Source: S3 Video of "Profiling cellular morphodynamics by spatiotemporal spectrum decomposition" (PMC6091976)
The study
The authors film cultured Cos7 cells (monkey kidney, fibroblast-like), track the local protrusion and retraction of the cell edge, and develop a way to break that motion into instantaneous frequencies and amplitudes, to test what these say about the signalling that controls the edge.

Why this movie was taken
It is one example from a set of unstimulated, spontaneously moving cells, with no light inhibition or other perturbation. The cell sits on fibronectin-coated glass and was imaged by epifluorescence with a 40x objective. Grey is fluorescence, according to the methods most likely mCherry-lifeAct, which labels actin. The coloured lines are computer-segmented outlines of the cell edge, overlaid and coloured by time from blue (0 min) to red (30 min), as in the colour bar. Single panel; printed clock from 00:00 to 30:00 min; 91 frames, so about 20 s apart if evenly spaced (the camera interval in the methods is 10 s). Scale bar 20 µm.

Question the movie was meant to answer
How does the edge of this unstimulated cell move over 30 min, where around the periphery, and how much?

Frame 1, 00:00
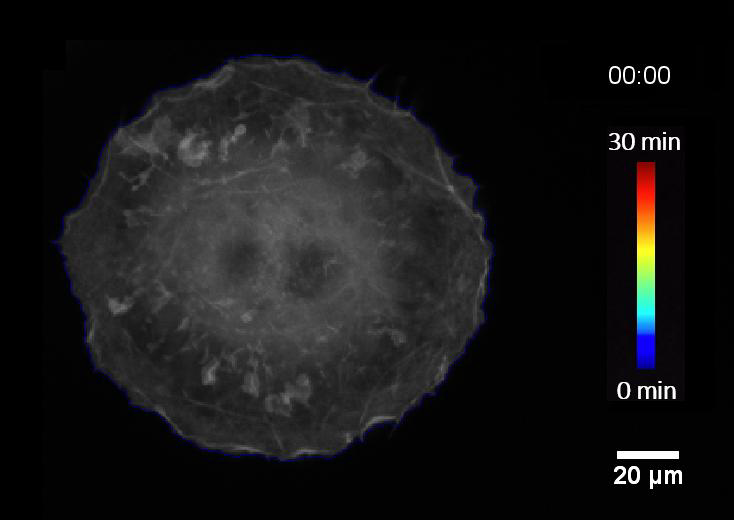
This Cos7 cell has spread on fibronectin into a broad disc about 135 µm across, with no evident front or rear. Its edge position reflects a local contest. In spreading cells generally, Rac and Arp2/3 drive branched actin assembly that pushes the membrane out, while integrin adhesions grip the substrate and resist retrograde flow, and Rho-driven myosin contraction and membrane tension pull inward. Because these signals act locally and feed back on one another, neighbouring edge sectors can advance and withdraw on their own schedules. The experiment asks how that happens without any stimulus.

At the start, actin (most likely reported by lifeAct) is concentrated in short rim segments, strongest along the lower margin, where it probably marks ruffles or folded lamellipodia. The rim is gently scalloped, and thin bundles run parallel to it in places, consistent with contractile arcs spanning between adhesions. Fine spikes at the upper right could be filopodia or retraction fibres; one frame cannot distinguish them. Bright irregular patches ring the cell interior, perhaps dorsal ruffles or actin around endocytic structures. Two dim central ovals are probably nuclei excluding the probe, suggesting a binucleate cell. The single outline provides only the baseline, so protrusion and retraction cannot yet be judged.

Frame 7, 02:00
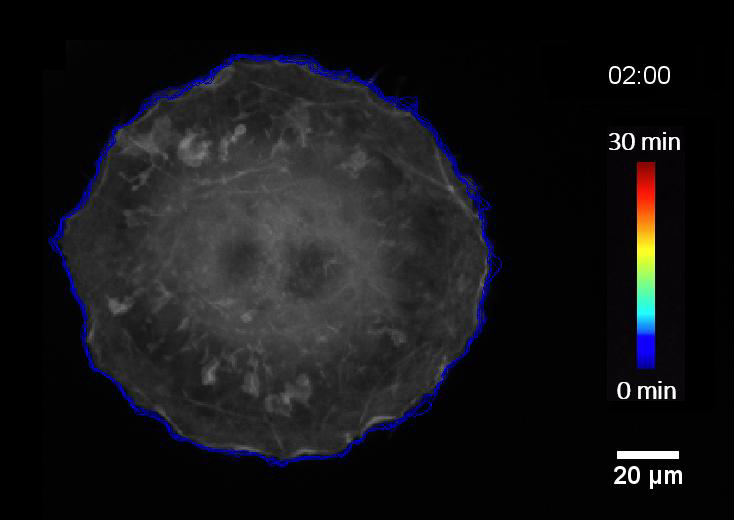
Over these first two minutes the unstimulated cell keeps its overall footprint, while short stretches of its edge shift on their own schedules. Successive outlines stay within about 1-2 µm of each other around most of the rim, but a few sectors a few micrometres wide reach farther. The upper-right sector, where the spikes sit, bulges almost 4 µm by 01:00 and has subsided by 01:40. A pointed tip then leaves the right shoulder by 01:40, about 3-4 µm out, and small lobes on the right and lower-right margins follow at 01:40-02:00, each about 3 µm beyond the starting edge. Each advance takes under a minute, fast enough for a burst of Arp2/3-driven lamellipodial growth, probably under locally raised Rac activity; in other cells Rac activity tracks local protrusion closely (PMC10724141). A bleb or a spike caught by the segmentation would look similar, and the paper's live-actin recording of this same cell shows a small bright knob at the right lobe's tip and a thin spike beyond the shoulder. Staggered, local onsets argue against a cell-wide contraction or spreading pulse.

The actin picture here is a still first frame under accumulating outlines, so only the contours report motion. The live recording shows the bright interior patches changing shape within about a minute, as dorsal ruffles would.

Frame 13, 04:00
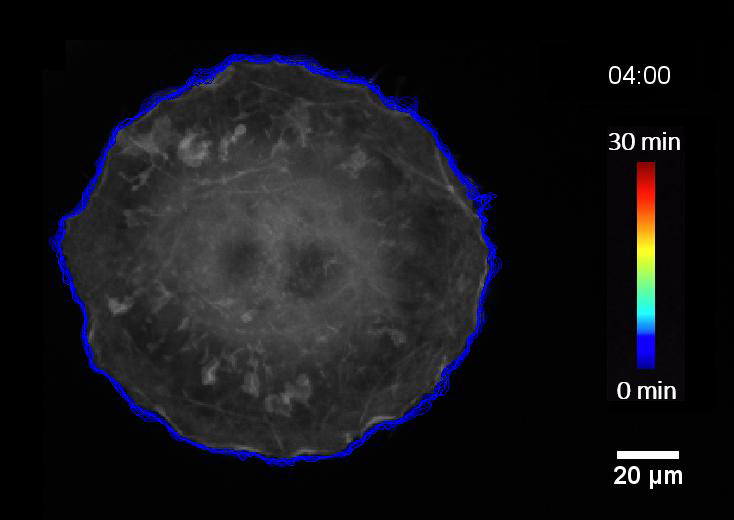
The cell goes on fluctuating about a nearly fixed footprint, with protrusion and withdrawal roughly balanced rather than producing net spreading. Over these two minutes the band of outlines thickens to about 2-3 µm around much of the rim, mostly by filling in near positions already visited. On the right margin, the lobe from about 01:40 reaches no farther: new contours fall behind its tip, so that burst was brief and the edge pulled back, or the segmentation had caught a transient feature.

New excursions are again local. The right-shoulder point already out at 01:40 persists and sharpens, reaching about 5 µm beyond its starting edge between 02:40 and 03:20, and a small lobe forms around 03:00-03:20 on the lower-right margin beside the earlier one. Neighbouring sectors firing in turn would fit a local Rac-actin burst exciting adjacent membrane, though two lobes cannot establish a travelling wave. The shoulder is better explained by a filopodium or retraction fibre: its contour is narrow and jagged, and the live-actin recording of this cell shows a thin spike running outward from its tip. Most of the lower-left rim moves only about 1 µm, perhaps through stronger adhesion or tension, but one stretch of it bulges about 3 µm at 02:40 and falls back within a minute, so it can still protrude.

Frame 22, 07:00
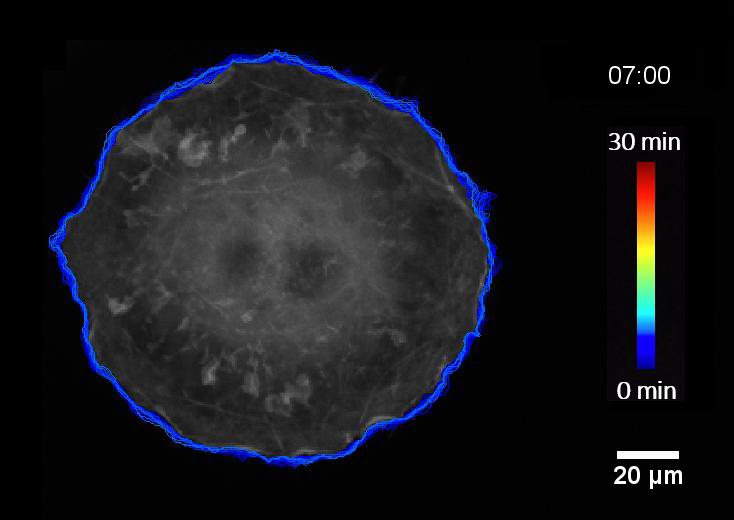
The cell keeps redistributing protrusion around its rim instead of spreading: as some sectors gain ground, earlier active ones withdraw. At about 06:00 the top margin pushes out a small peak, some 1-2 µm past its earlier positions. The left corner sharpens by roughly 1 µm, and a small point appears on the lower-right margin by 06:40. The upper-right sector that bulged at 01:00 fires again at about 04:40, reaching some 3 µm. Meanwhile the right margin runs about 2-3 µm inside its earlier tip, and the right-shoulder point collapses completely, its edge falling about 6 µm from the 03:20 tip to just inside the starting edge.

Brief advance without lasting gain suggests that new lamellipodia or spikes there failed to secure stable adhesions, letting retrograde flow and myosin contraction pull the membrane back. Limited membrane or actin supply, or shared tension, could also make sectors compete, but simultaneous gain and loss does not prove such coupling. Much of the lower-left rim still weaves within 1-2 µm, yet the stretch that bulged at 02:40 advances again, reaching about 3.5 µm beyond its start by 07:00, so this side is not simply held fast. With the actin image unchanged, these causes remain inferred.

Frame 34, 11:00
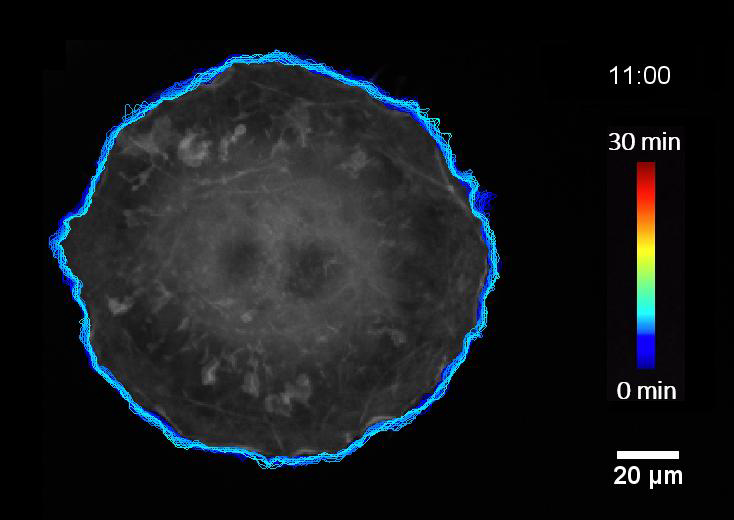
The cell keeps its footprint but shifts protrusion to new sectors, and at least one exhausted sector becomes active again. The right margin, withdrawn at 07:00, starts advancing by about 08:20. By 11:00 it has regained most of the lost ground, close to the 01:40 tip, so its earlier retreat was not a permanent loss of protrusive ability. The right shoulder differs: its old jagged tip stays abandoned, while the edge just above it bulges by 07:40-08:20.

Farther along, the upper-right margin begins to push out around 09:00-09:40 and throws several ragged points about 3 µm outward by 11:00. The upper-left margin makes a similar excursion that peaks near 08:40-09:00 and is lost within a minute. The bottom pushes out a narrow point at about 09:40, some 3 µm long, and the lower-left stretch active at 07:00 stays 2-3 µm beyond its start. Re-advance after a pause fits an excitable Rac-actin network recovering from local inhibition, or renewed adhesion, but one repeat does not establish a rhythm. The upper-right points are partly spikes: in the live-actin recording of this cell, thin straight fibres run outward from them, as filopodia or retraction fibres would, so they need not mark a broad lamellipodium.

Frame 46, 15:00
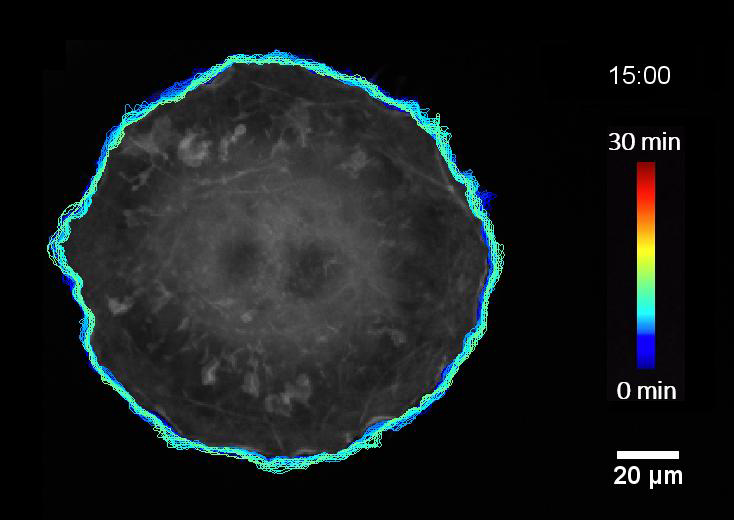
The cell now has several separated sectors protruding within a few minutes of one another, while other stretches give ground. The right margin, recovering at 11:00, passes its 01:40 tip from about 12:20 and gains another 1-2 µm by 13:40, so its second advance outreaches the first. That could mean new adhesions formed during the earlier advance gave actin polymerization firmer support, though the contours cannot show adhesions.

The bottom margin jumps out about 2 µm at 11:40. Between it and the lower-right rim, a lobe bursts out from 12:00, gains about 3-4 µm by 12:30 and has lost most of it by 15:00. A lobe on the lower-left margin reaches about 4 µm beyond its start at 13:00, and its crest then slides along the edge toward the left corner by several micrometres. A rounder lobe swells just above the left corner at 13:40, and the corner itself follows by 14:00-14:20. Both sideways moves hint that protrusive activity can spread to adjacent membrane, as in an excitable Rac-actin network. Meanwhile the upper-left rim and part of the left side below the corner edge inward by 1-2 µm, probably where contraction or tension outweighs polymerization.

From about 14:00 the balance tips: several lobes fall back, and by 15:00 more of the rim is giving ground than gaining.

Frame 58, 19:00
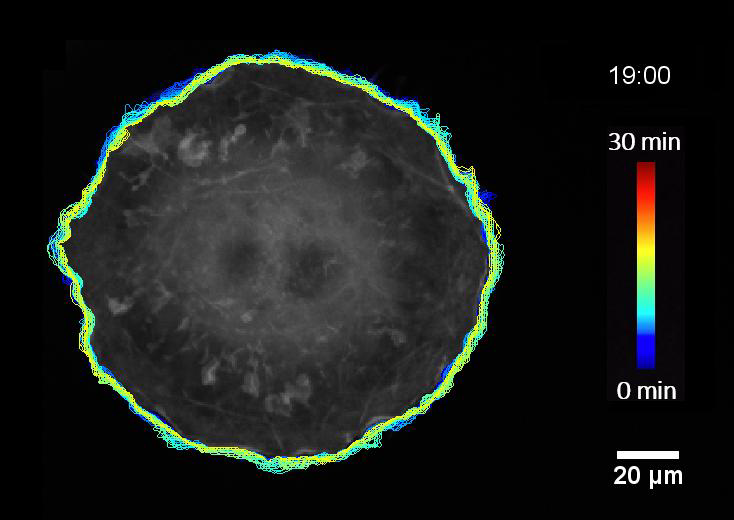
The cell continues toward withdrawal in these four minutes, and most sectors that had gained by 14:00 lose what they won. The newest contours at the bottom fall about 3 µm inside their earlier reach, the left corner and the lobe above it pull back about 2 µm or more, and the lobe between the bottom and lower right stays collapsed. The right margin also settles about 2 µm inside its farthest tip, which weakens my suggestion that new adhesions had secured its second advance. On the upper-left rim a small notch forms by 18:20-19:00 and reaches almost 5 µm inside the starting edge, probably marking local detachment or contraction.

Separated sectors retreat in the same few minutes, so a shared rise in myosin contraction or membrane tension is possible. The average edge moves inward only about 0.2-0.3 µm, however, which independently fluctuating sectors could produce by coincidence, so this is weak evidence for a common signal.

Protrusion has not stopped. The right margin below the old shoulder tip bulges more than 4 µm at 18:30 and is already receding by 19:00, as the edge just above that tip throws out new points of about 2-3 µm. A small lobe also appears below the left corner from 18:00, so local signalling can still overcome the retreat.

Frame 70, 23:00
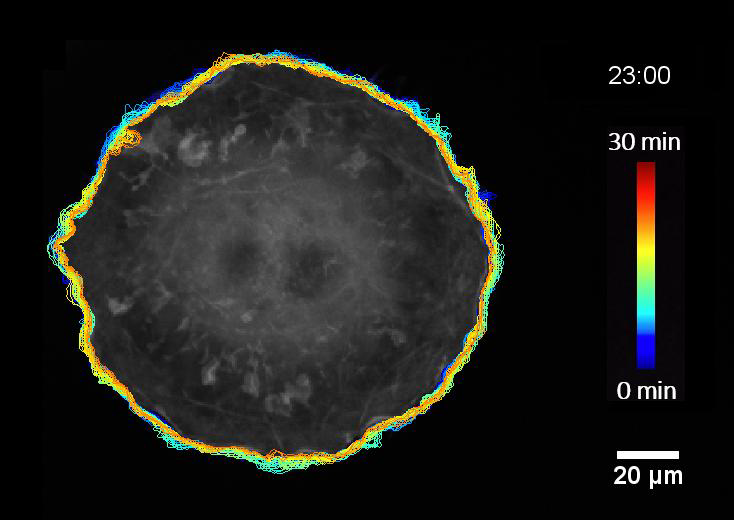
The cell's withdrawal deepens before it stops: between about 21:00 and 23:00 nearly half of the rim pulls in, while less than a fifth advances. The left corner and the side below it lose about 1.5-2.5 µm, the bottom about 1.5 µm and the right margin and shoulder 1-2 µm, whereas most of the top and lower right hold. This simultaneous retreat is larger than independently fluctuating sectors should usually give, so a shared rise in contraction or membrane tension is plausible, though neither is measured. Bleaching is a poor explanation, because it should draw in the whole edge steadily.

The strongest local retraction is the upper-left notch, which deepens stepwise by about 3 µm into a rounded pocket roughly 8 µm inside the starting edge, with its mouth held on both sides. Flanking adhesions probably hold while the stretch between them detaches and is pulled in by myosin. In the live-actin recording of this cell the pocket is dark and bright actin strands lie just behind it, so a real gap is much likelier than dim lamella missed by the segmentation.

Protrusions remain brief. The shoulder points and the lobe below the left corner last to about 20:00, then fall back about 3 µm; the left corner regains roughly 2 µm at 20:40 and loses it; and a small lobe on the upper-left shoulder of the top margin rises at 21:20-22:00 and is gone by 22:30.

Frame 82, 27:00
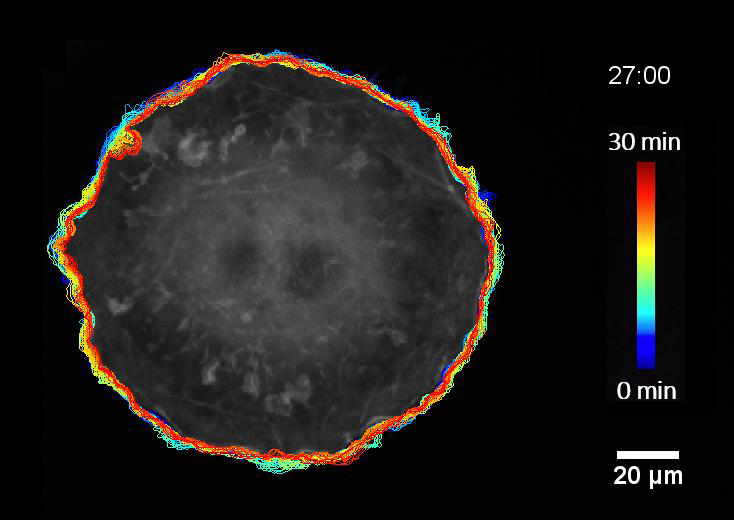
The cell stops shrinking and regains a little ground, while the upper-left notch passes its deepest point. The pocket gains about 2 µm more, to roughly 10 µm inside the starting edge at 25:00, then begins to fill, and by 27:00 its floor lies about 1 µm farther out. Myosin pull there has probably met firmer adhesions or stiffer actin, and new protrusion from the floor or sides has begun to win. In the live-actin recording of this cell the pocket stays dark through this period, with bright actin along its inner border, so the gap is probably real. The shallower dent just above the left corner also reverses: the newest contours pass outside its floor by 27:00.

Protrusion restarts elsewhere, and each burst is short. The upper-left rim between the notch and the top lobe pushes out about 3 µm from 24:00 to 24:40 and has fallen back by 25:40. A lobe at the lower right, next to the sector that collapsed earlier, gains about 3 µm by 25:30 and is mostly gone by 26:30. The bottom margin recovers about 2 µm. Just below the left corner, the edge instead slips inward about 1 µm. These opposing moves in separate sectors favour local Rac-actin and contractile control over a continuing cell-wide contraction, although neither activity is measured here.

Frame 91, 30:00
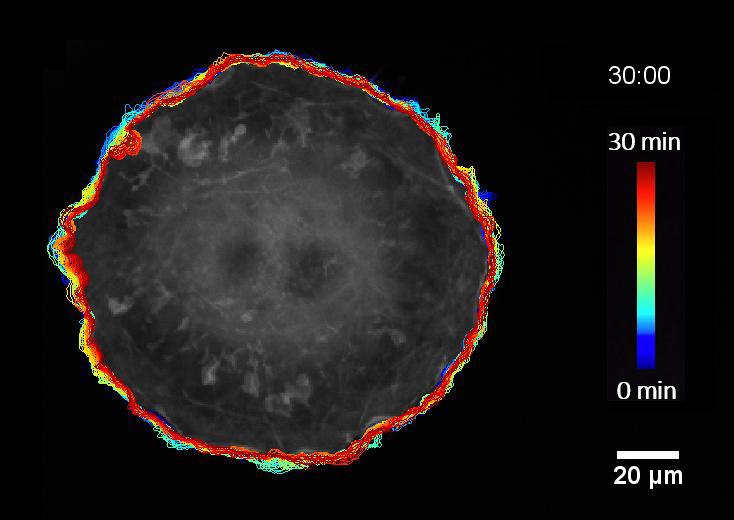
The cell ends the half hour with its main retraction moved to a new sector. Just below the left corner, the inward slip seen by 27:00 continues for another 2-3 µm, leaving a shallow, rounded pocket 6-7 µm inside the starting edge at 30:00, and the corner tip itself is drawn in by about 1-3 µm. Local adhesion release under myosin pull is again likely: in the live-actin recording of this cell the pocket is dark and fine fibres remain at the corner, as retraction fibres left by a withdrawing edge would.

The upper-left notch fills in. Its floor advances about 4 µm, from almost 9 µm to less than 5 µm inside the starting edge, and the rounded pocket has nearly flattened out by 28:20, so the cell can repair a deep local retraction within a few minutes, probably by renewed lamellipodial protrusion. Just above the left corner a lobe advances about 3 µm from 28:50 to 29:30, so protrusion and withdrawal run side by side only micrometres apart.

Over 30 min, this unstimulated cell keeps its disc shape and loses only about 3-4% of its area. Most sectors fluctuate by 2-5 µm, with about 3 µm net loss on the left, little net change at the bottom, and only the notch reaching about 10 µm. Locally regulated, weakly coordinated Rac-actin and contractile activity would explain this pattern, but edge position alone cannot identify the signals.

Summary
This unstimulated Cos7 cell holds a broad, unpolarised footprint about 135 µm across while its rim protrudes and withdraws sector by sector. In cells generally, Rac-Arp2/3 actin assembly pushes the edge out, while adhesions, Rho-myosin contraction and membrane tension resist or reverse it; in one other cell line Rac activity rises with local protrusion and Rho with retraction (PMC10724141). None of these was measured here, so their roles are inferred. From 00:00 to 04:00, short lobes and a spike-like point appear on the upper right, right shoulder, right and lower-right margins, and most fall back within a minute or two. From 07:00 to 15:00, activity moves among the upper right, right, bottom, lower left and left corner; the right margin re-advances past its earlier tip. From about 14:00 the balance tips inward, and the clearest shared retreat comes at 21:00-23:00. An upper-left notch deepens to about 10 µm at 25:00, then refills by about 4-5 µm by 30:00. A shallower pocket forms below the left corner by 29:00-30:00, while the edge above that corner advances. Protrusions are thus mostly brief and local, and the cell neither spreads nor migrates noticeably.

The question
The movie answers where and how much the edge moves fairly clearly, but only partly how it moves. Activity occurs around the whole periphery in separate sectors. Most positions range over 2-5 µm (median about 3 µm), and the notch reaches about 10 µm inside the starting edge. Net change is small: area falls 3-4%, with about 3 µm lost on the left and almost nothing at the bottom. By contrast, the paper's polarised cell (S1 Video) moves its front and rear by tens of micrometres in the same time. Edge motion in one place is unrelated to motion more than about 10-20 µm away along the rim on time scales up to two minutes. Frames 00:00 and 04:00 give the baseline and early lobes, 15:00 shows several sectors' advances, 25:00 the notch at its deepest, and 30:00 the accumulated range and the new left pocket. Overlapping outlines hide individual speeds, and the actin image is a frozen first frame. S5 Video shows the same cell with live actin and matching contours: it supports the notch as a real gap and several jagged points as spikes. Its scale bar implies sizes about 17% larger, so absolute distances carry that uncertainty. One cell shows no population variability.

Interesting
First, the notch deepens while its flanks hold, then refills within about five minutes. Local adhesion release under myosin pull, followed by new protrusion, could explain this. I am fairly sure the notch is real, since it is dark in the live recording, but unsure of the mechanism. Imaging paxillin and a membrane marker, then inhibiting ROCK or Arp2/3, would test which step each controls.

Second, much of the rim withdraws together at about 21:00-23:00, more than shuffled, independent sectors usually do, whereas the smaller retreat at 15:00-19:00 could be coincidence. Shared tension or a contractile pulse is possible. My confidence is low, because the window was picked after seeing the data and comes from one cell. Edge cross-correlation across many cells, with a tension sensor such as Flipper-TR and a RhoA reporter, would help.

Third, the cell appears binucleate, with two dim central ovals that persist throughout the live recording, and its interior actin patches change shape within about a minute, like the dorsal ruffles that form spontaneously in disc-shaped fibroblasts (PMC4289068). Failed cytokinesis could produce such a large, unpolarised cell. I am moderately sure of two nuclei but unsure of any effect on the edge. DNA staining, and comparing edge motion in mononucleate and binucleate cells of matched area, would test it.

